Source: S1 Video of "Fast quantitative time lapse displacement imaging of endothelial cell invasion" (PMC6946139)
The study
The authors combine light-sheet microscopy (SPIM) with image registration to measure how human umbilical vein endothelial cells (HUVEC) deform the matrix around them. Cells seeded as a layer on a 1.5 mg/ml collagen gel containing the pro-angiogenic factor S1P invade it overnight and form sprouts.

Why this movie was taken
Measuring absolute matrix displacements needs a reference image of the gel without cell forces. To get it, the authors add cytochalasin D, a cell-permeable drug that disrupts the actin cytoskeleton. One sprout is filmed live at 37 °C, before and after the drug. Single panel, greyscale; the signal is most likely LifeAct-GFP, which labels F-actin in the cells (the caption does not name the channel). The beads in the gel do not appear to be shown. The drug is added after 15 min; an asterisk marks its presence in the system. Clock in h:min, 00:00 to 04:14; 128 frames, so about 2 min per frame (calculated, not stated). Scale bar 25 µm. Whether frames are projections or single planes is not stated.

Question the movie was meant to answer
What happens to the shape and protrusions of the sprout over time, before and after the drug is added?

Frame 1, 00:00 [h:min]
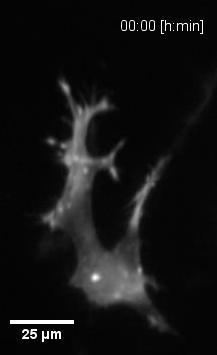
An endothelial sprout has invaded collagen and holds itself there with a branched actin skeleton, still drug-free at this point. S1P drives this invasion. In endothelial cells generally, S1P receptors signal through Rac and Rho: actin polymerizing at filament barbed ends pushes protrusions out between the fibres, integrins grip the collagen, and myosin II pulls on it, which deforms the gel. Cytochalasin D, due at 15 min, caps barbed ends, so it will test how far shape, protrusions and traction depend on continued actin assembly.

The signal, probably LifeAct-GFP on F-actin, is dim and diffuse in the wide cell body and stronger in the arms. One thick arm reaches about 70 µm from the body and forks at its tip into two actin-rich branches, with faint hair-like filopodia between them. Side branches leave its shaft, one of them forked, probably exploring or gripping separate fibres. A second, thinner arm points toward a much dimmer strand that runs out of the field and may belong to another cell or lie deeper in the gel. A short tapered process extends from the opposite end. The concave edges between arms suggest a cell under tension between anchorage points, though one frame cannot show force or movement. The compact bright spot in the body may be an actin aggregate; its identity is unclear. Whether this is one cell or several cannot be told without a junction or nuclear marker.

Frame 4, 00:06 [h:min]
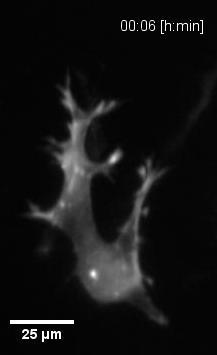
The sprout keeps its overall architecture while rebuilding its tips within minutes, so its actin is turning over quickly before any drug arrives. On the main arm's shaft, the forked side branch largely loses one prong. The other shortens, then gathers actin into a bright, blunt tip by 00:06, probably local assembly or contraction, although movement in depth could also brighten it. Meanwhile the stubby branch nearer the body draws out into a slender process within about 2 min, and both end branches of the arm split into finer spikes. This looks like trial-and-error probing, with protrusions kept or withdrawn perhaps according to how well they grip collagen.

The second arm now ends in a splayed fork that is distinct from the faint strand beyond it, which strengthens the reading that the strand is a separate process, probably of a neighbouring cell. The opposite process shortens by roughly 5 µm and the body loses a side corner, rounding slightly. Together these suggest rear retraction, probably myosin-driven, but the body's own displacement is small.

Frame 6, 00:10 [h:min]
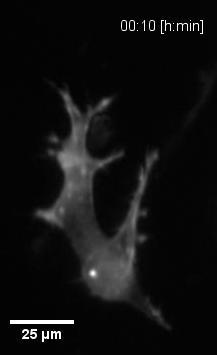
Still without drug, the sprout keeps swapping fine protrusions while its larger arms and body stay in place, the baseline cytochalasin D must be judged against. The second arm's splayed fork collapses by 00:08 into a single tip that then persists and advances a few micrometres, probably one prong outlasting the others. On the main arm, one end branch loses its forward spike as a neighbouring one elongates, and the side branch's blunt actin tip draws out into a slender process, then shortens slightly. The branch nearer the body withdraws by about 3 µm and thickens at its base, suggesting retraction into the cell cortex.

The opposite process re-extends by about 5 µm by 00:08, then partly shortens and thins. This weakens my rear-retraction reading: it fluctuates, and the bright spot in the body barely moves. The adjacent body edge does pull inward by roughly 3 µm, perhaps through local contraction. The modest overall dimming carries no biology, because the display appears scaled to the brightest point of each frame; only the relative brightness of structures within the sprout can be compared.

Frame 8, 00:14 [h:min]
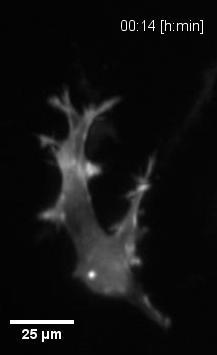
With no drug marker yet showing, the sprout is still remodelling its protrusions, with local actin build-up accompanying some retractions. The main arm's inner side branch shortens from about 13 to 5 µm by 00:12, then becomes a bright, blunt stub by 00:14. This repeats its earlier shorten-and-brighten episode, which favours retracted actin being compacted or newly assembled at the stub, though focus could contribute. Across the shaft, two faint fragments give way to one continuous process that then splays at its tip, probably sampling several fibres.

The second arm extends a thin spike by 00:12. By 00:14 actin has gathered in a bright node with side spikes some 12 µm behind the tip, so its active site may be shifting backward while the tip roughly holds its place. Bright knobs also appear near this arm's base.

Cytochalasin D is known to produce actin foci in other cells; because similar ones form here beforehand, foci alone will not prove drug action. Loss of regrowth would be stronger evidence.

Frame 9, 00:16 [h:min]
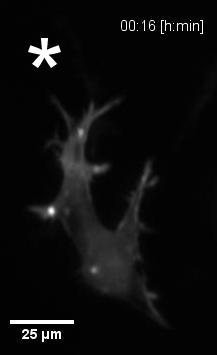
Cytochalasin D is now in the system, but the sprout can still push out protrusions, so barbed-end assembly is probably not yet fully blocked. The drug went in only about a minute ago and may still be diffusing through the collagen. The branch nearer the body lengthens by about 4-5 µm, and the main arm's inner stub draws out again by a similar amount.

Two compact actin foci appear, one in the main arm just below its fork and the brightest at the base of the body-near branch. Relative to the body, this second focus is nearly four times brighter than anything there at 00:14, and it is tighter than the earlier blunt tips, so it could be a first drug-induced aggregate. In fibroblasts the related drug cytochalasin B packs F-actin into patches within 30 min (PMC4847871). The knobs near the second arm's base fade meanwhile, so ordinary turnover remains possible.

One end branch reduces to a single thin process, the outer side branch shrinks to a faint curl, and the second arm's tip retreats by about 2 µm. The whole sprout looks dimmer only because the display is scaled to the new bright focus: the body, its spot and the background all fall by a similar factor. This step therefore shows no loss of F-actin. The arms and body keep their layout, with no general collapse.

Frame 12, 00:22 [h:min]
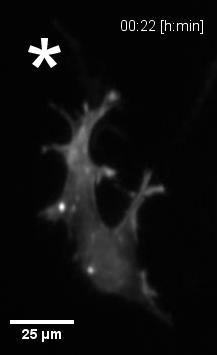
Six to seven minutes into cytochalasin D, the sprout is still extending some protrusions, so actin assembly is probably only partly inhibited, perhaps because drug is still entering through the gel. The main arm's outer side branch rebuilds from a faint curl into a straight process with a knobbed tip, and the second arm's side prong grows into a stout branch as its main tip withdraws by about 5 µm. A faint thread appears between the second arm and the main arm's inner stub; contact is unproven.

The focus at the base of the body-near branch persists and moves about 4 µm toward the shaft as that branch shortens and broadens, suggesting actin drawn inward by cortical contraction. Small puncta in the shaft and a bulbous end-branch tip may be early drug effects, though similar blunt tips formed beforehand. The focus below the fork vanished by 00:18, and another nearby was equally brief, which weakens my suggestion that it was a drug-induced aggregate. The arms and body stay extended, so there is no collapse yet.

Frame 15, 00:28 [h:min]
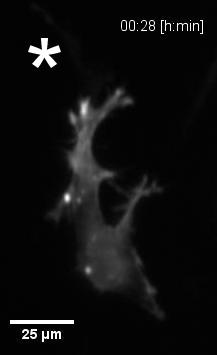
About thirteen minutes into cytochalasin D, the sprout still extends some tips, but losses are becoming more noticeable, consistent with assembly being limited while contraction continues. The main arm's outer side branch shortens progressively until only faint bristles remain at its base, and the second arm's stout prong thins and frays into small spikes by 00:26. Yet the bulbous end branch splits into two prongs that reach several micrometres further by 00:28, so barbed-end growth is probably not fully blocked. A dim process beyond the fork, probably another cell's or lying deeper, also brightens steadily between 00:22 and 00:28.

Beside the fork, a thin process and a short spike give way to two bright, blunt actin tips between 00:26 and 00:28. Drug-induced compaction is possible, but blunt tips also formed before treatment.

The body edges pull in by only about 1-2 µm and the opposite process's faint tip retracts about 4 µm, while the body's bright spot barely moves, favouring local contraction over drift. The branch-base focus travels another 4 µm along the shaft toward the fork; its persistence since 00:16 makes it the better candidate for a drug-induced aggregate.

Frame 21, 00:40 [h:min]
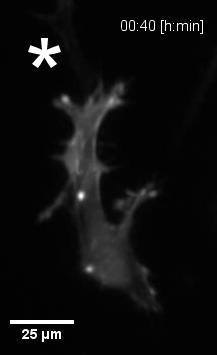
About 25 min into cytochalasin D, the sprout is still growing protrusions and widening its main arm, so enough barbed ends probably remain uncapped for assembly. The two blunt actin tips beside the fork lose their brightness by 00:30, and a slender process stands there by 00:34. It broadens into a branch with a bright tip by 00:40, so those tips were probably ordinary turnover, and my reading of mounting losses was premature. The branch nearer the body also regrows by a few micrometres.

The main arm widens by roughly a third into a spiky web, while F-actin lines its concave edge, suggesting cortical bundles still under tension. The dim process beyond the fork broadens and forks too, so other protrusions in the treated gel are also still remodelling. The branch-base focus moves another 5 µm into the shaft by 00:32, then stops, while the body's spot stays put. This fits inward transport ending once it reached the arm's cortex or interior.

Other protrusions fail: the thread toward the second arm disappears by 00:32, that arm's tips become knobbed, and the opposite process extends until 00:34, then retracts about 6 µm.

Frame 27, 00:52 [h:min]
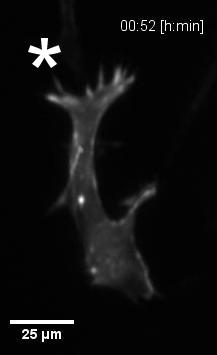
About 37 min into cytochalasin D, the sprout is still advancing its leading end while its shaft and rear contract, so enough barbed ends probably remain free for local assembly. One end branch sends out a lateral spike at 00:42-00:44, loses it by 00:46, then broadens into a fan of F-actin-rich spikes and gains about 5 µm. The opposing end branch draws its blunt tip into a longer point.

The shaft's spiky web proves transient: its flank spikes withdraw and it narrows by roughly a third. Actin puncta along that edge are followed by a bent, cable-like strand by 00:50, perhaps compacted web actin, a bundle or a membrane fold. The opposite process retracts about 6 µm, leaving an actin-lined body edge that suggests cortical contraction.

The branch-base focus slips about 2 µm toward the body, so my reading that its transport had ended was premature. The body's spot also shifts by a similar distance and keeps its brightness relative to the body. New body puncta could reflect the drug, but they are faint.

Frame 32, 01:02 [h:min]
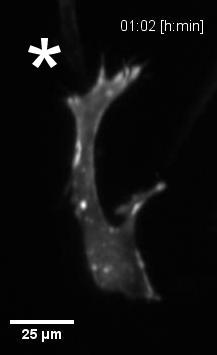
About 47 min into cytochalasin D, the sprout still advances one end branch while retracting the other, and its actin is becoming more clumped. This suggests partial inhibition: some tips still assemble filaments while elsewhere actin is compacted.

The retracting end branch loses about 8 µm, mostly by 00:58. It leaves a thin thread, probably a filopodium or retraction fibre, and condenses to a bright knob before splitting into two. The other end branch gains about 4-5 µm as its spikes become broader lobes, and the second arm's knobbed tip extends about 3 µm.

The shaft's bent strand brightens and thickens by 00:56 without growing longer, while the branch nearer the body withdraws to a faint trace. That favours bundling or contraction of F-actin over a simple membrane fold. Body puncta are now clearer, including a new one beside the old spot, and the F-actin lining the edge between the arms breaks into dots. Together these strengthen the case for drug-induced aggregation, though focus could contribute. The branch-base focus slips another 2 µm toward the body.

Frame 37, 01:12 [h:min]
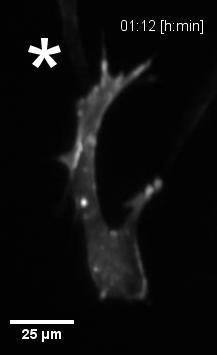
About 57 min into cytochalasin D, the sprout still builds new protrusions while consolidating its fork, so inhibition of actin assembly probably remains partial. The retracting end branch is absorbed into the arm's flank by about 01:08. The opposite branch's lobed fan narrows to a single tapered spike, and the spike between them thickens and sends up a thin extension, gaining about 7 µm.

From 01:08 a broad-based process emerges beside the shaft's F-actin strand, reaching about 5-6 µm. The strand may brace its base, though I cannot show that it generates the process.

Elsewhere actin is compacted. The second arm's bright base segment fades as its tip resolves into two beads, and the opposite process withdraws about 5 µm, rounding the body corner, which suggests cortical contraction.

One of the paired body puncta brightens at 01:04 and then breaks up by 01:06, so I gave body puncta too much weight as drug-induced aggregates. The branch-base focus persists, a stronger candidate.

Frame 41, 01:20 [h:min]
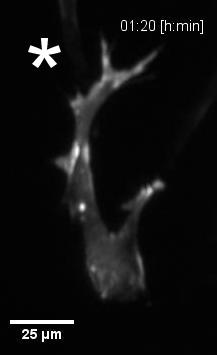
About 65 min into cytochalasin D, the sprout constricts its main arm while still lengthening an end branch, so contraction and some actin assembly apparently continue together. The shaft below the fork narrows by roughly a third, mainly after 01:14, as its concave edge pulls in by about 4 µm. F-actin brightens in the existing strand on one flank, and a patch on the opposite edge draws out by 01:16-01:18, then becomes a compact bundle by 01:20. These paired bundles suggest actomyosin contraction across a narrow neck, although thinning alone could also crowd filaments together.

The fork's ragged flank resolves into a clean Y. Its tapered end branch gains about 5 µm, while dense F-actin fills another 4 µm or so of the other spike's thin extension without its faint tip advancing. A cluster of small spikes on the outer flank stays put as the shaft narrows, perhaps held by collagen adhesion.

The second arm compacts into a string of beads without withdrawing. The branch-base focus slips about 2 µm further bodyward and remains compact.

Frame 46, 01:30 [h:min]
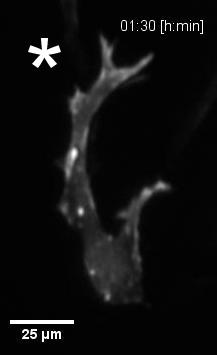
About 75 min into cytochalasin D, the sprout is redistributing its cortical actin, and its tips still move both ways, so inhibition still looks partial. F-actin from the compact bundle on the main arm's concave edge spreads bodyward from 01:22. A bright patch reaches the lower shaft by 01:26 and continues as a fading streak, covering about 10 µm in 6 min. This suggests myosin-driven cortical flow, though successive assembly could look similar. The neck stays narrow after this bundle disperses, so paired contraction is not needed to maintain it.

The opposite bundle persists while its neighbouring process shrinks to a faint trace. The body-near branch gathers actin at its tip by 01:26 and extends about 3 µm. The lengthening end branch reverses, losing about 4 µm mainly after 01:26, while the second arm gains about 3 µm.

The branch-base focus and a body punctum move bodyward together by 1-2 µm, so this slip is at least partly shared with the cell. It differs from the focus's inward travel of about 12 µm in the first 16 min after the drug appeared, when the body's spot moved less than 2 µm; that early movement was independent transport.

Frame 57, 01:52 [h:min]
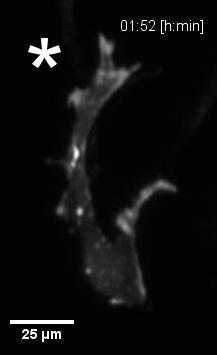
About 97 min into cytochalasin D, the sprout still grows a fine process while F-actin gathers at branch bases and edges, so some assembly apparently persists as protrusions consolidate. The tapered end branch withdraws about 6 µm. From 01:38 an actin node forms across the fork, then broadens as the fork becomes a webbed wedge. A faint thread remains beyond the shortened branch, perhaps a filopodium or retraction fibre.

The process beside the shaft's strand regrows to roughly 8 µm, clearly by 01:44, while the strand slims and shortens. Its shared root keeps local bracing plausible, but the outgrowth does not require a growing strand. Nearby, the outer-flank spikes condense into a blunt hook.

The second arm's inner spike folds into a thick actin-rich lobe at its base, and its beads largely merge into a band as the tip gains 2-3 µm, so that beading was reversible. F-actin also lines the adjoining body edge more continuously, suggesting cortical tension. The branch-base focus holds still; the bodyward drift has stopped.

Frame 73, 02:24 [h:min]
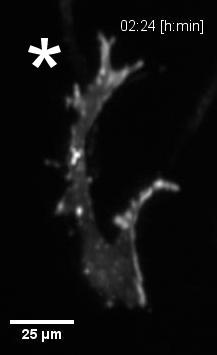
About two hours into cytochalasin D, the sprout has largely stopped protruding and retracting. This meets the loss-of-regrowth test set earlier, so barbed ends are probably now mostly capped. The stop is gradual: frame-to-frame change within the sprout was already about half its early level by 01:40-01:52 and falls to about a quarter by 02:08. Branch tips that used to move 5-10 µm in ten minutes shift only 1-2 µm in 32 min, and from about 02:08 their layout barely changes. Phototoxicity could also slow the cell.

The remaining F-actin is coarsening into clumps. The outer-flank hook resolves into crossed spikes by 02:08, the fork's node breaks into puncta, and the shaft's strand becomes a Y-shaped cluster by 02:18. The actin bar on the body's rear edge shrinks to dots by about 02:02. The side process beside the strand fragments although the strand persists, which weakens the bracing idea. The second arm beads again.

Yet the arms stay extended and the cable along the body edge survives. Collagen adhesions, microtubules and residual actin probably hold the shape, which therefore does not show whether traction remains.

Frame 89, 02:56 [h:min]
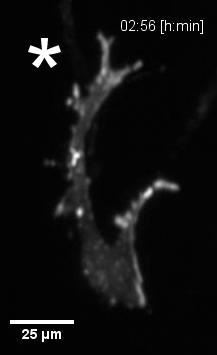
The sprout is now almost static after about 2 h 40 min of cytochalasin D, consistent with sustained capping of barbed ends. Neither fork branch regrows over 32 min, and their tips shift by less than 1 µm. The shaft's Y-shaped cluster and the branch-base focus barely move, so the earlier cortical flow has probably stalled too, perhaps because myosin no longer has a connected actin network to pull on. General loss of cell activity remains possible.

What continues is slow, local condensation of F-actin. On the outer flank, the crossing side spike rounds into an isolated bead by 02:40-02:46, and the faint side process beside the shaft's cluster separates into two dots by about 02:40. In the second arm, F-actin gathers into a brighter mid-arm segment, with a dimmer gap before the tip segment. These gaps need not mean the cell has broken, because the probable LifeAct signal does not show membrane. The compact spot that marked the body from the start loses about a quarter of its brightness relative to the body, so residual filaments are also being lost in places. The arms remain extended without visible recoil and the body-edge cable persists, although its upper stretch looks fainter.

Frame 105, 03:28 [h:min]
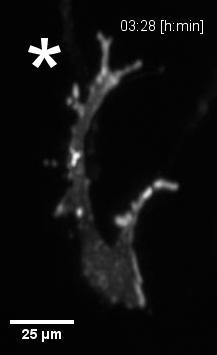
The sprout holds the same arrested shape after about 3 h 13 min of cytochalasin D. Neither fork branch, second-arm tip nor body-near branch regrows, and the shaft's F-actin cluster and the branch-base focus stay in place. This lasting arrest supports sustained capping of barbed ends, although loss of cell health would look similar. A steady position is useful for a reference image, but it does not by itself show that the gel is free of force.

Only slow, local rearrangement of the remaining F-actin continues. At the second arm's base, neighbouring clumps gradually merge into one thicker lobe. The compact spot present in the body since the start fades until it can no longer be told from its surroundings. The cluster and the focus keep nearly the same brightness relative to the body, so a fade confined to the spot fits local filament disassembly without replacement better than bleaching. The body-edge cable keeps its lower part and a thin upper stretch leading to the second arm's base, so some tension along it cannot be excluded. Adhesions, microtubules or the surrounding collagen may also help hold the outline.

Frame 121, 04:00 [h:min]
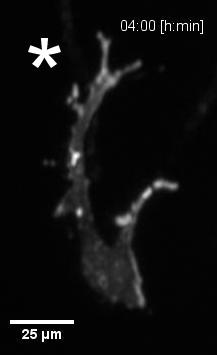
The sprout stays arrested after about 3 h 45 min of cytochalasin D, with no tip regrowing or withdrawing measurably over 32 min. This supports lasting capping of barbed ends, although lost cell health remains an alternative.

The remaining F-actin rearranges only slightly. The second arm's basal clumps smooth further into one lobe, probably as residual filaments coalesce. The shaft's cluster keeps its short prong and its brightness relative to the body, and the two side dots beside it also persist, so most of the leftover actin is now stable rather than still condensing.

The body-edge cable remains a thin line up to the second arm's base. Residual tension along it therefore cannot be excluded, and this stable shape cannot by itself establish a force-free reference; bead positions would have to show that.

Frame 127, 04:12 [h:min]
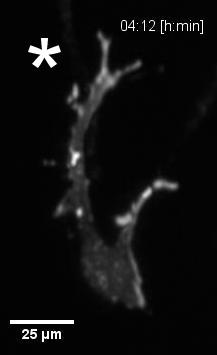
The sprout shows no measurable change in these 12 min, nearly four hours into cytochalasin D. Both fork branches, the body-near branch and the second arm keep their positions and lengths, whereas before the drug, tips grew or withdrew by several micrometres over a similar time. This fits lasting capping of barbed ends, although a cell in poor health could look the same.

The remaining F-actin also stays put: the second arm keeps its basal lobe and segments, the shaft's cluster keeps its short prong, and the branch-base focus and body-edge cable persist. Slow condensation has therefore either stopped or become too slow to detect here.

Protrusion dynamics have thus stopped in the presence of the drug without the arms collapsing, probably because adhesions, microtubules, residual actin and collagen support them. The stable shape suits reference imaging, but only bead positions could show that traction has gone.

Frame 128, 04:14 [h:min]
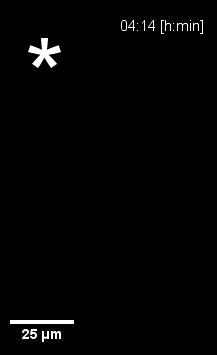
This last time point says nothing about the sprout, because the frame holds no image data: the cell, its faint neighbouring strands and the dim background all vanish together within 2 min. Death, detachment or F-actin disassembly would be expected to leave debris, diffuse probe or background signal, and the arms were stable up to 04:12. Acquisition probably ended, or an empty frame was appended.

The sprout's last observable state is therefore the one at 04:12, with arms extended, tips arrested and residual F-actin in clumps and a body-edge cable. Protrusions kept turning over for more than 90 min after cytochalasin D, with activity already falling to about half by 01:40-01:52, and had largely stopped by about 02:08. The arrest therefore came slowly, perhaps reflecting drug entry or gradual capping. Without an untreated sprout imaged equally long, phototoxicity or declining health could have contributed.

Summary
An endothelial sprout holds itself in collagen with actin-supported arms and explores by assembling F-actin at its tips while its cortex contracts; S1P is known to promote this invasion. Before the drug (00:00-00:14), fine protrusions grew, split and withdrew by several micrometres within minutes while the larger arms and body stayed in place. Cytochalasin D is marked from 00:16, when a compact, very bright actin focus appeared at a branch base and then travelled about 12 µm into the shaft by 00:32. Turnover continued for more than 90 min, so inhibition was probably partial at first, but activity had fallen to about half by 01:40-01:52. The fork advanced well beyond its 00:22 position, the shaft narrowed around 01:20, and the process at the opposite end withdrew into the body by 01:12.

Between 01:52 and 02:24 the sprout largely stopped protruding, with little layout change after about 02:08. The remaining F-actin, probably shown by LifeAct, gathered into clumps and segments that became brighter relative to the body, consistent with barbed-end capping. To 04:12 only slow local condensation and the fading of the body's original spot were visible, and the arms stayed extended. The 04:14 frame contains no image of the sprout.

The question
The movie answers this partly. It shows clearly what shape and protrusions do: rapid tip turnover before the drug (00:00-00:14), continued but uneven growth and retraction afterwards (00:22-01:52), then near-arrest with clumped actin and extended arms (02:24-04:12). The body lost its opposite process but kept nearly its width, and the sprout did not collapse or round up.

The movie does not establish that cytochalasin D caused every change, because one sprout has no untreated control, the pre-drug baseline is short, and phototoxicity could slow it. Because the display appears scaled to the brightest point of each frame, the total amount of F-actin cannot be followed; the apparent dimming at 00:16 is not a loss. Nor does the movie show when traction ended, since the beads are not shown.

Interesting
1. The fork's leading branches reached roughly 16-23 µm further between 00:22 and 02:24, despite the drug, while the body stayed in place. Slow drug entry or uncapped barbed ends could permit this, and so could microtubule-based extension: some carcinoma cells in collagen extend protrusions that cytochalasin B scarcely inhibits but colchicine strongly does (PMC3534040). I am confident in the extension, unsure of its cause. Fluorescent drug analogues, a dose series, microtubule depolymerization and 3D tracking with vehicle controls would test it.

2. The arms kept their shape after protrusion stopped. Microtubules, adhesions or collagen may support them, or tension may persist. The stability is clear; the mechanism is a guess. Bead displacement, followed by myosin inhibition, microtubule depolymerization or laser cutting of the arms, would separate these.

3. The second arm's beads merged by 01:52, then returned as lasting segments by 02:24, while a body-edge cable persisted. Residual filaments may condense differently by location, with stable bundles resisting loss. I am moderately sure of the pattern. Photobleaching recovery, a membrane marker and myosin imaging would test actin turnover, membrane continuity and contraction.

